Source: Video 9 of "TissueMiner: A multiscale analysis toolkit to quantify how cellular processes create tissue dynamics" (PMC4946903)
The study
The authors built software that stores and analyses segmented, tracked cells from long time-lapse movies of epithelia. They demonstrate it on the Drosophila pupal wing, comparing cells in vein and inter-vein regions.

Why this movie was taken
It is a visualization of cell divisions in the veins only. The wing is wild type and carries knock-in Ecad::GFP (grey image), which outlines the cells; it was imaged live at 25°C. The coloured bands are tracked cells of the vein regions (the paper names veins L2, L3, L4 and L5). These regions were defined late, when veins are recognizable, and traced back through cell lineages. Colour gives the time a cell identity first appears; a division ends the mother's identity and starts two new ones. Legend, in hours after puparium formation (hAPF): grey 15-16, blue 16-18, red 18-20, magenta over 20. Single panel; the red printed clock runs from 15.0 to 31.9 hAPF in 201 frames, about 5 min apart. No scale bar is visible.

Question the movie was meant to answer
When and where do cells divide within the veins, and does the timing differ between or along veins?

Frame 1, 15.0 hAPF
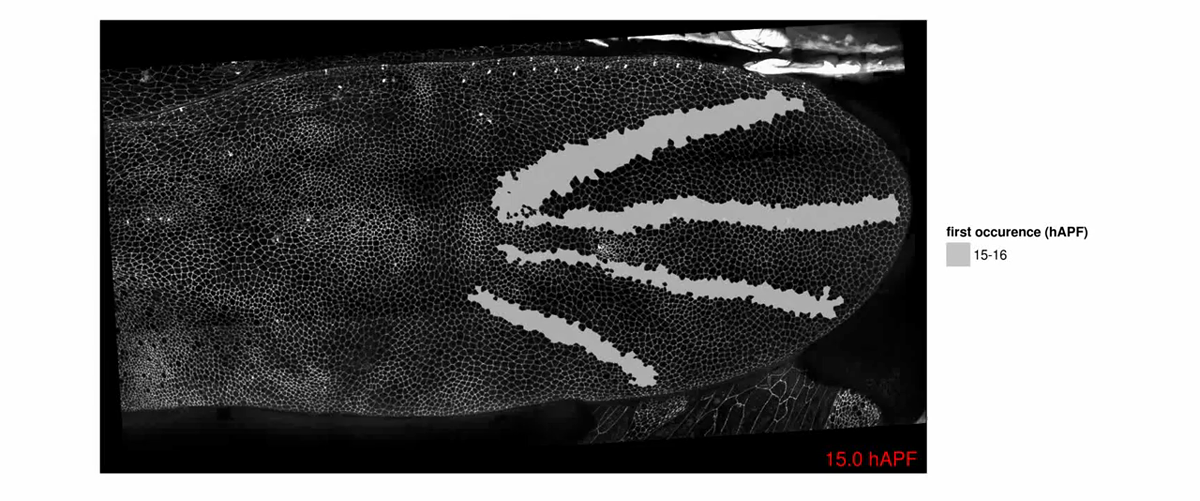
The Drosophila pupal wing at this stage is a flat epithelial sheet, its cells joined by adherens-junction belts that Ecad::GFP labels. The hinge lies proximally and the broad blade tapers to a rounded distal tip. From other work, EGFR, Notch and Dpp signalling divide the blade into veins and inter-veins, and many pupal wing cells wait in G2 before a last round of division in roughly this period. Later, hinge contraction pulls against a blade anchored distally to the cuticle, so the tissue shears and elongates. The experiment asks when prospective vein cells divide, using the birth of each cell identity as the marker.

At 15.0 hAPF every tracked cell belongs to the starting class. That is true by definition and says nothing about earlier divisions. The four bands, probably L2 to L5 from anterior to posterior, are ancestors of later vein cells, so their shape reflects lineage rather than visible differentiation. The L2 ancestors form a broad territory that nearly meets L3 proximally, with a few excluded cells between them, while L4 is narrow there. The surrounding cells are mostly compact polygons without strong elongation. A patch of very small apices between L3 and L4 may be a sensory or crossvein site.

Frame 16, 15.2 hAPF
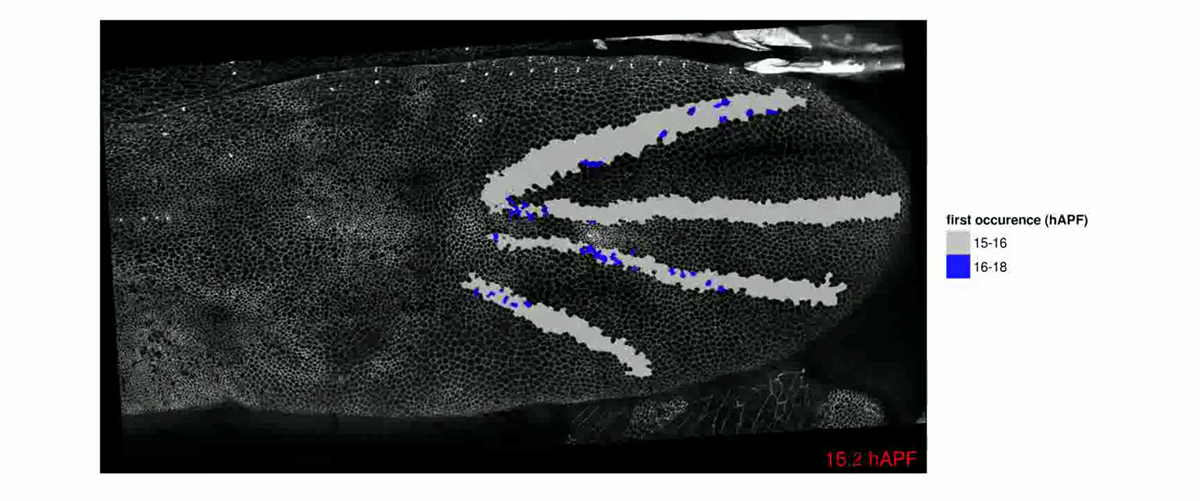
Prospective vein cells are already dividing, and the first daughters classed as born after 16 hAPF now appear. They are not the first to divide: the study's companion cell-generation movie of this same wing shows that by 16 hAPF daughters already covered about 11-18% of L3, L4 and L5, densest in proximal L3, middle L4 and proximal L5, but only about 4% of L2, mostly at its distal tip. Here they share the starting label, so the earlier uniform class hides an early start in which L2 lags. The clock is best read as 16.2, since it had already passed 15.9 and the new class requires at least 16 hAPF.

The new daughters, many in adjacent pairs or small groups as expected of sisters, are unevenly distributed. They cluster where L2 and L3 converge proximally, in L4 beside the small-apex patch, and in proximal L5, with others scattered in distal L2 and further along L4. Most of L3 has none. Neighbouring cells are probably leaving G2 at similar times under local cues, perhaps through String/Cdc25, which this movie cannot test.

Meanwhile the proximal ends of the bands creep toward the hinge while the distal ends of L2 to L4 barely move, so the blade may be starting to stretch under hinge pull.

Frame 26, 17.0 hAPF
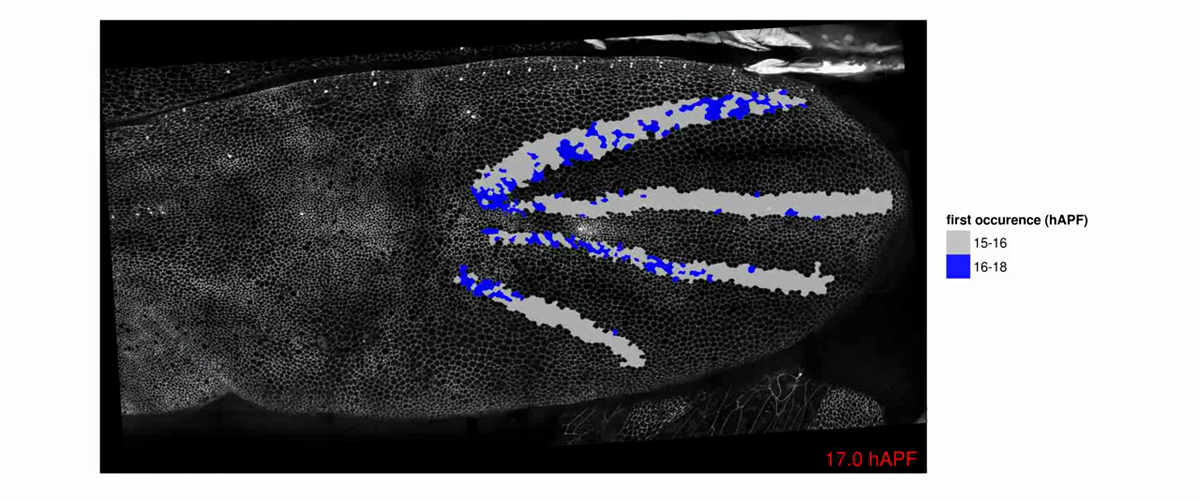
L2 cells are now dividing at an accelerating pace: daughters born since 16 hAPF rise from about 4% to a third of the band's area in 48 minutes, as expected if many cells leave G2 within a short window. L4 and L5 add daughters more steadily, to about 27% and 19%, and L3 only to about 7%. Divisions accumulate next to earlier ones in the L2-L3 convergence, proximal L5 and L4, but L2 also starts at several separate places, including midway and near its distal end. That argues against one wave sweeping out from the hinge. Local cues that permit mitotic entry, or neighbours sharing cell-cycle phase, would fit better; cell outlines alone cannot separate these.

The veins are clearly out of step. L2 divides along most of its length and L4 through its proximal and middle parts, whereas most of L3, distal L4 and most of L5 beyond its proximal end still hold starting-class cells, which have not divided since 16 hAPF. L3's few daughters lie mostly along its edges.

The distal ends of L3 to L5 now move hingeward about as far as their proximal ends, so these bands mostly shift as a whole. L2's distal end stays in place while its proximal end moves, so L2 alone clearly lengthens, by about 4%.

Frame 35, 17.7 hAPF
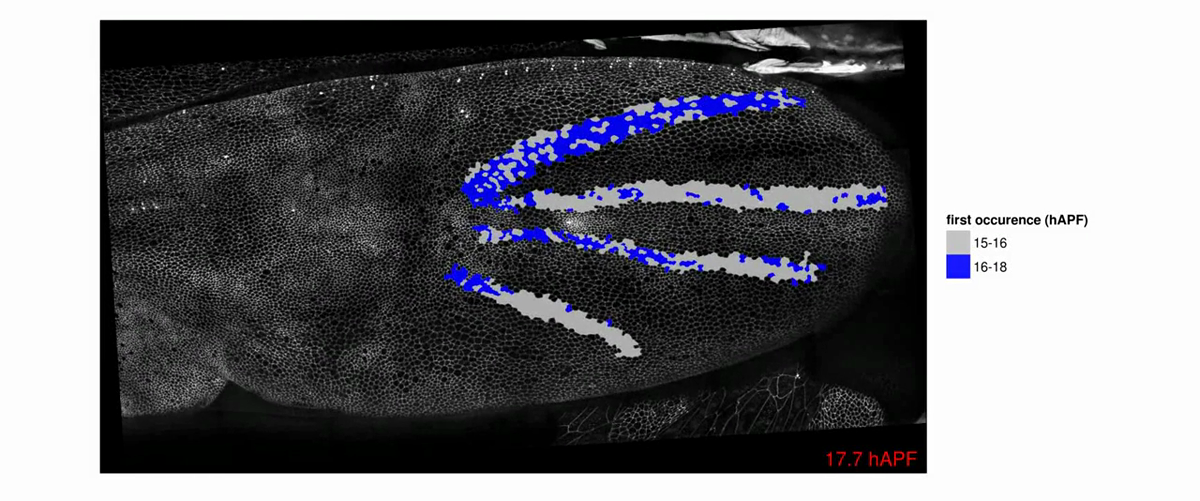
L2 cells are passing through their division window together: daughters born since 16 hAPF now fill most of the band, joining the earlier separate clusters and leaving islands of starting-class cells, mainly along its proximal anterior side. Such filling-in suggests neighbours enter mitosis at staggered times within a shared permissive period, rather than in strict synchrony.

New sites have opened in L3 and L4. L3 cells begin dividing at the distal tip, then in the band's interior farther proximally, so division there is no longer mostly at the edges. Distal L4 cells also divide, while the stretch between them and the middle of L4 lags. Starts at opposite ends further weaken a single hinge-to-tip wave. L5 still divides almost only proximally.

L2's proximal end again moves hingeward while its distal end stays fixed, and L5's proximal end moves about twice as far as its distal end. L2 therefore keeps lengthening while its cells divide, by about 3%, whereas L3 and L4 still mostly shift as a whole.

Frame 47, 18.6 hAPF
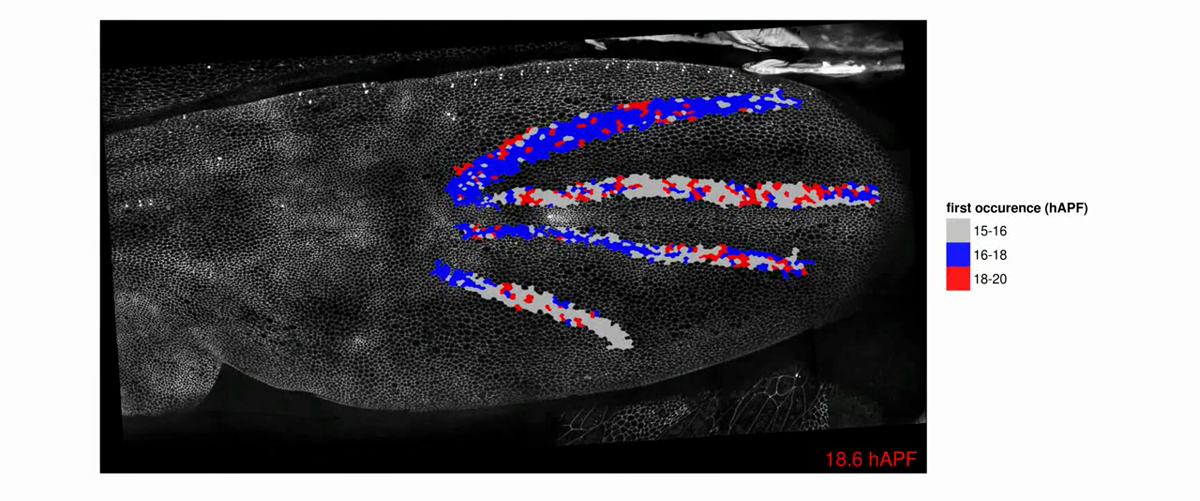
Division in the vein lineages is shifting from L2 to L3, distal L4 and L5. L2 is nearly finished: its interior islands of starting-class cells shrink first, then the clusters along its anterior edge divide after 18 hAPF, leaving scattered stragglers. These late daughters mostly replace starting-class cells rather than earlier daughters, which suggests that most L2 cells divide only once in this window.

L3 cells now divide quickly, first in the distal part, then at several places proximally, with large undivided stretches remaining in between. The lagging stretch of L4 fills in, and L5 cells start dividing midway along the band while its distal end stays quiet. Each vein lineage thus seems to have its own schedule, probably through local control of G2 exit.

The proximal ends of L2, L4 and L5 move hingeward more than their distal ends, by up to about twice or more. This strengthens the case for proximodistal stretching, consistent with hinge pull against distal anchorage, though force is not measured here.

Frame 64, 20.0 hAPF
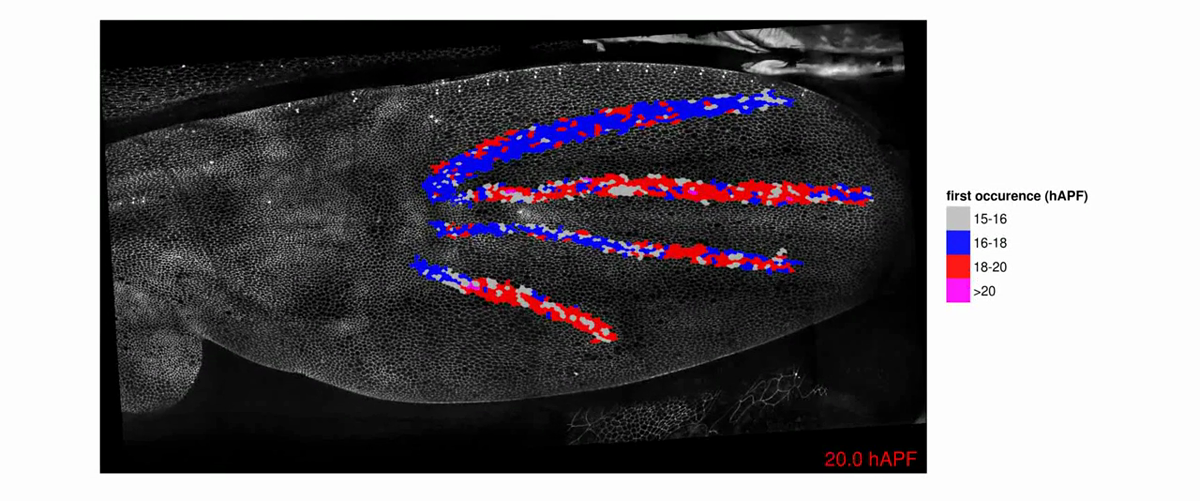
L5 and L3 are now going through most of their visible divisions, completing the handover from L2. L5 cells divide first through the middle of the band, with a few at its distal edge, and then the distal end fills quickly between about 19.3 and 20.0 hAPF. The starting-class stretches of L3 also break up and shrink as daughters accumulate among them, leaving patches mainly near its middle. Distal L4 fills in as well. The first daughters classed after 20 hAPF appear in small groups in L3 and proximal L5, beside lagging starting-class cells.

L2 barely changes, and its 16-18 hAPF daughters mostly keep their identity. This supports a single division per cell in this window. The starting-class cells left at L2's distal tip may already have divided before 16 hAPF, or may be late or arrested.

L2 and L4 lengthen as their proximal ends move hingeward two to three times as far as their distal ends. L5 mostly shifts as a whole, so stretching is uneven across the blade.

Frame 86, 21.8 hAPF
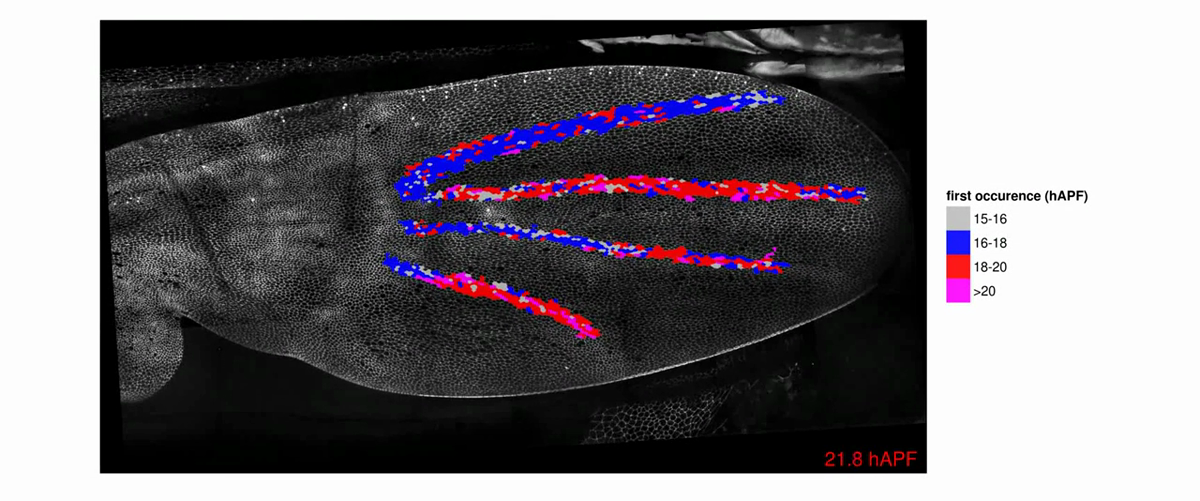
The last wave of vein divisions is running out, and stretching is becoming the dominant change. The late dividers in L5 and L3 go first: starting-class cells at L5's distal tip and along its proximal posterior edge are replaced by daughters born after 20 hAPF, mostly by about 20.6 hAPF. L3 adds small groups mainly in its proximal and middle parts, and a few cells divide at L4's distal tip. After about 20.9 hAPF only scattered divisions follow, including a few in L2. In the companion generation movie of this wing, more than half of these late daughters are second-generation cells, so this wave is largely a second division by a minority, while most vein cells have divided once.

Starting-class cells persist at L2's distal tip, in L4 beside the small-apex patch and in parts of L3 and L5. The same movie shows that most of those in L2's tip, L4 and L5 had already divided at 15-16 hAPF, whereas nearly half of those in L3 had not divided at all.

Proximal ends of L2 and L3 move hingeward about four times as far as their distal ends, L4's about twice as far, and the bands lengthen by 4-5% while narrowing. L5 now lengthens too. Hinge contraction against distal anchorage would explain this, probably through cell elongation and rearrangement.

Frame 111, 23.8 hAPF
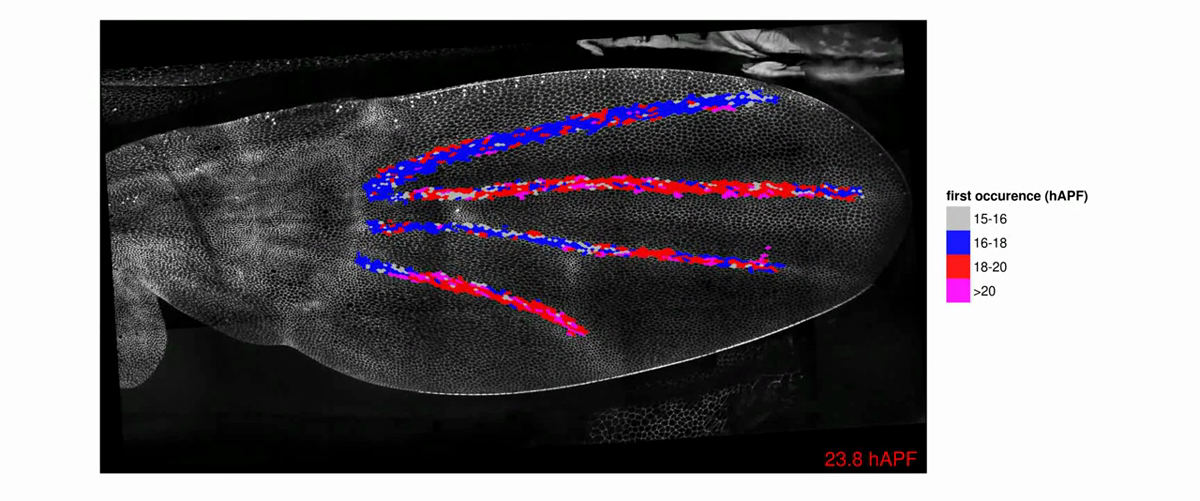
The vein lineages have all but stopped dividing, and the blade is now being reshaped without adding many vein cells. The mosaic of birth classes in each band stays essentially the same for two hours, with only a few more late daughters. The persistent starting-class cells therefore look arrested or already finished, rather than merely delayed.

The proximal ends of L2 to L4 keep moving steadily hingeward, at least four times as far as their distal ends, while L5's move more than twice as far. L2, L4 and L5 lengthen by roughly 6-8%, so elongation or rearrangement of existing cells must account for most of this, consistent with continued hinge pull. The bands narrow more than they lengthen, losing about 6-14% of their apical area. In the companion cell-area movie of this wing, vein cells stay small while inter-vein cells begin to enlarge, so vein cells are probably constricting apically.

Vein differentiation also begins to show. Brighter, apparently denser Ecad::GFP outlines strengthen between L4 and L5, probably the posterior crossvein, and beyond the tracked tips of L4 and L5. The small-apex patch now looks more like the anterior crossvein region, and its bright cell may be the single campaniform sensillum known there (PMC7252329).

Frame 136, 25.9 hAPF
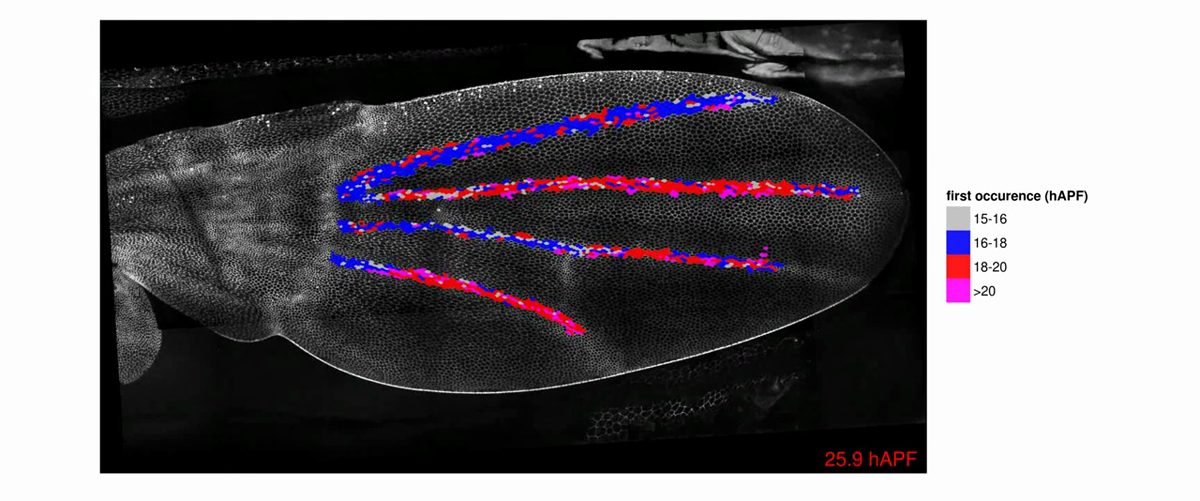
The blade keeps being drawn toward the hinge while the vein lineages remain essentially post-mitotic: the birth-class mosaic carries through unchanged, with no evident new late daughters, so growth in band length again owes little to division.

The proximal ends of L2, L4 and L5 move steadily hingeward together, while all the distal ends barely move. L5's distal end has now nearly stopped too, so that band lengthens by about 10%, against roughly 6% for L2 and L4. The strain is uneven: the bright cell near the anterior crossvein moves about three-quarters as far as the proximal ends, but the posterior crossvein moves only slightly. Tissue between the crossveins therefore stretches markedly, and tissue beyond the posterior crossvein hardly at all. Hinge contraction would produce this if distal tissue is held by its cuticle attachments or yields less; force is not measured.

The posterior crossvein and untracked distal L4 stay bright in Ecad::GFP, consistent with progressing vein differentiation.

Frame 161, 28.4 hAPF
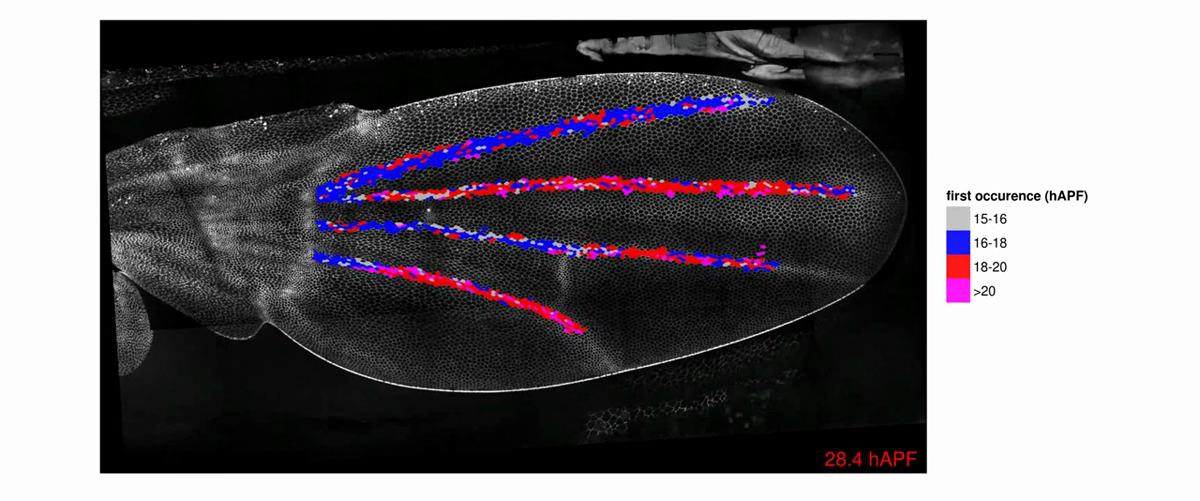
The blade is still being drawn toward the hinge, but more slowly, and the stretch is shifting proximally. The proximal ends of L2 and L4 keep moving hingeward at roughly two-thirds of their previous pace, with some further slowing after about 27.2 hAPF, while the distal ends stay nearly fixed. L2 and L4 lengthen by about 4% and L5 by about 7%, with no clear new late daughters, so existing cells must still elongate or rearrange.

The bright cell near the anterior crossvein now moves less than half as far as the proximal ends, and the posterior crossvein hardly moves. Most of the strain therefore lies proximal to the posterior crossvein, much of it now between the hinge and the anterior crossvein. Waning hinge contraction or a stiffening blade could explain the slowdown.

The hinge itself visibly shortens: its transverse crease stays in place while the Ecad-rich border with the blade moves toward it, reducing the distance between them by about 16%. Ecad::GFP brightens just distal to the crease and the notch in the posterior margin deepens, consistent with continued contraction of hinge cells. The posterior crossvein and untracked distal L4 also stand out more sharply as vein differentiation proceeds.

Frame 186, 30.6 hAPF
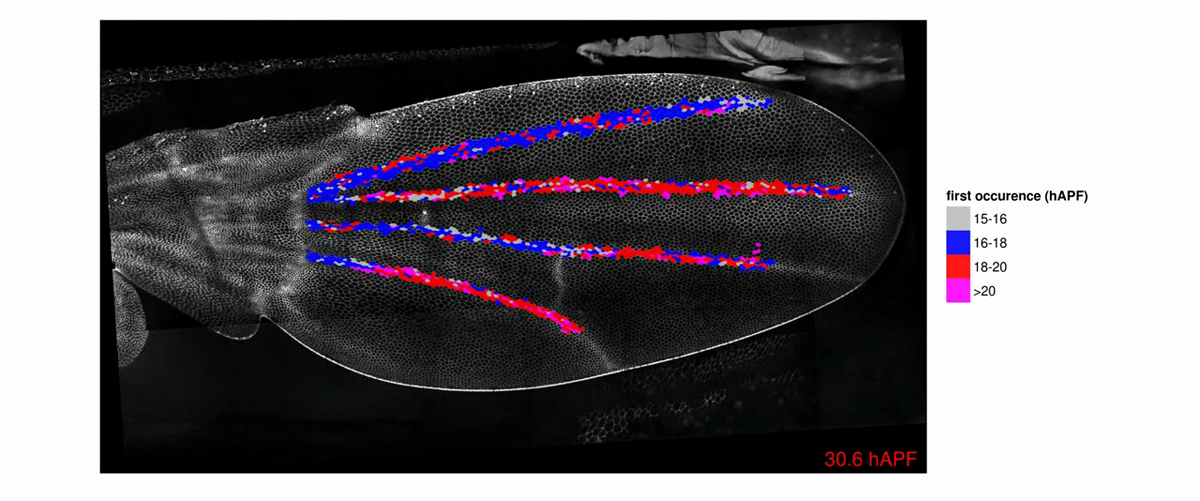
The blade has almost finished its proximodistal stretching. The proximal ends of the vein bands move hingeward at well under half their previous pace, most of it before about 29.9 hAPF, while the distal ends shift only slightly. The bands lengthen by just 1-2%, against 4-7% in the last interval, and the bright cell near the anterior crossvein drifts a little with the proximal tissue. The hinge between its crease and the blade shortens by only about another 9%. Hinge contraction is probably approaching balance with tension in the stretched blade, although stiffening could also stop the flow. The birth-class mosaic persists with no clear new daughters, so the vein lineages remain post-mitotic.

Vein refinement continues as the flow fades. The posterior crossvein and the untracked distal parts of L4 and L5 resolve into narrower, sharper Ecad::GFP lines, and a faint bright strip beside the bright cell supports an anterior crossvein there. The crossvein may still be narrowing by apical constriction, but the tracked longitudinal bands keep their apical area, so constriction there seems to have finished earlier. In other work, Notch signalling at vein borders restricts vein width.

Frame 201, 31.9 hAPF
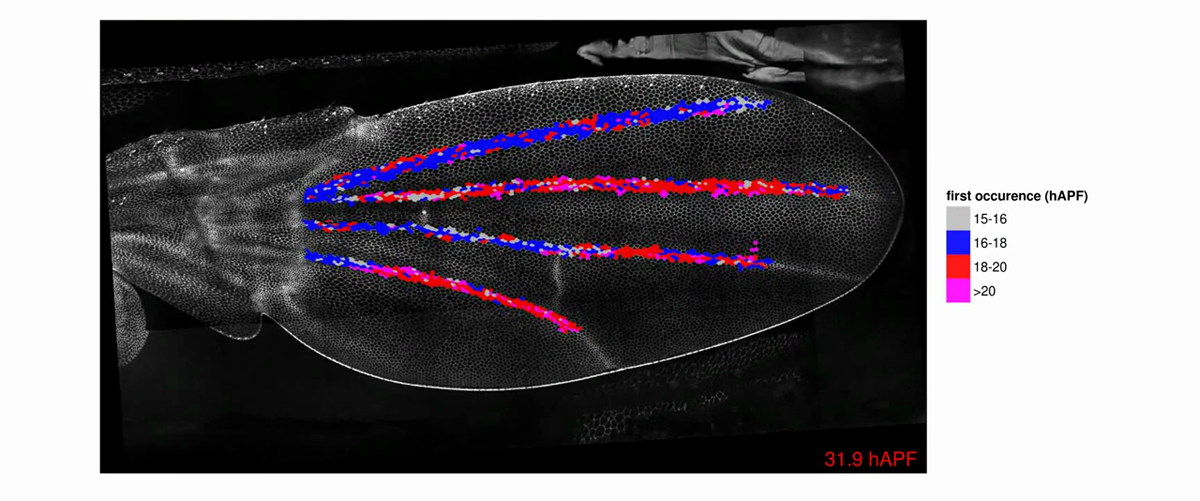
The blade has nearly come to rest, with vein differentiation continuing in a post-mitotic epithelium. The proximal ends of the bands creep hingeward only slightly and the distal ends drift almost as far, so the bands lengthen by well under 1%. This fits hinge pull now nearly balanced by resistance in the stretched blade, although waning contraction or stiffening remain possible.

The posterior crossvein and the strip beside the bright cell, probably the anterior crossvein, keep their strong Ecad::GFP and become slightly clearer. The tracked bands do not shrink further, so vein cells are holding an apical size they reached earlier.

The birth-class mosaic persists, so this final pattern records the division history after 16 hAPF: L2 and proximal-to-middle L4 divided mostly at 16-18 hAPF, most of L3, distal L4 and most of L5 at 18-20, with scattered later daughters. Timing therefore differs both between and along veins, which favours local control of mitotic entry over one hinge-to-tip wave. Most divisions preceded the strongest stretching, at about 21.8-25.9 hAPF, so elongation did not depend on continued division, although L2 had already lengthened by about 15% by 18.6 hAPF, while its cells divided.

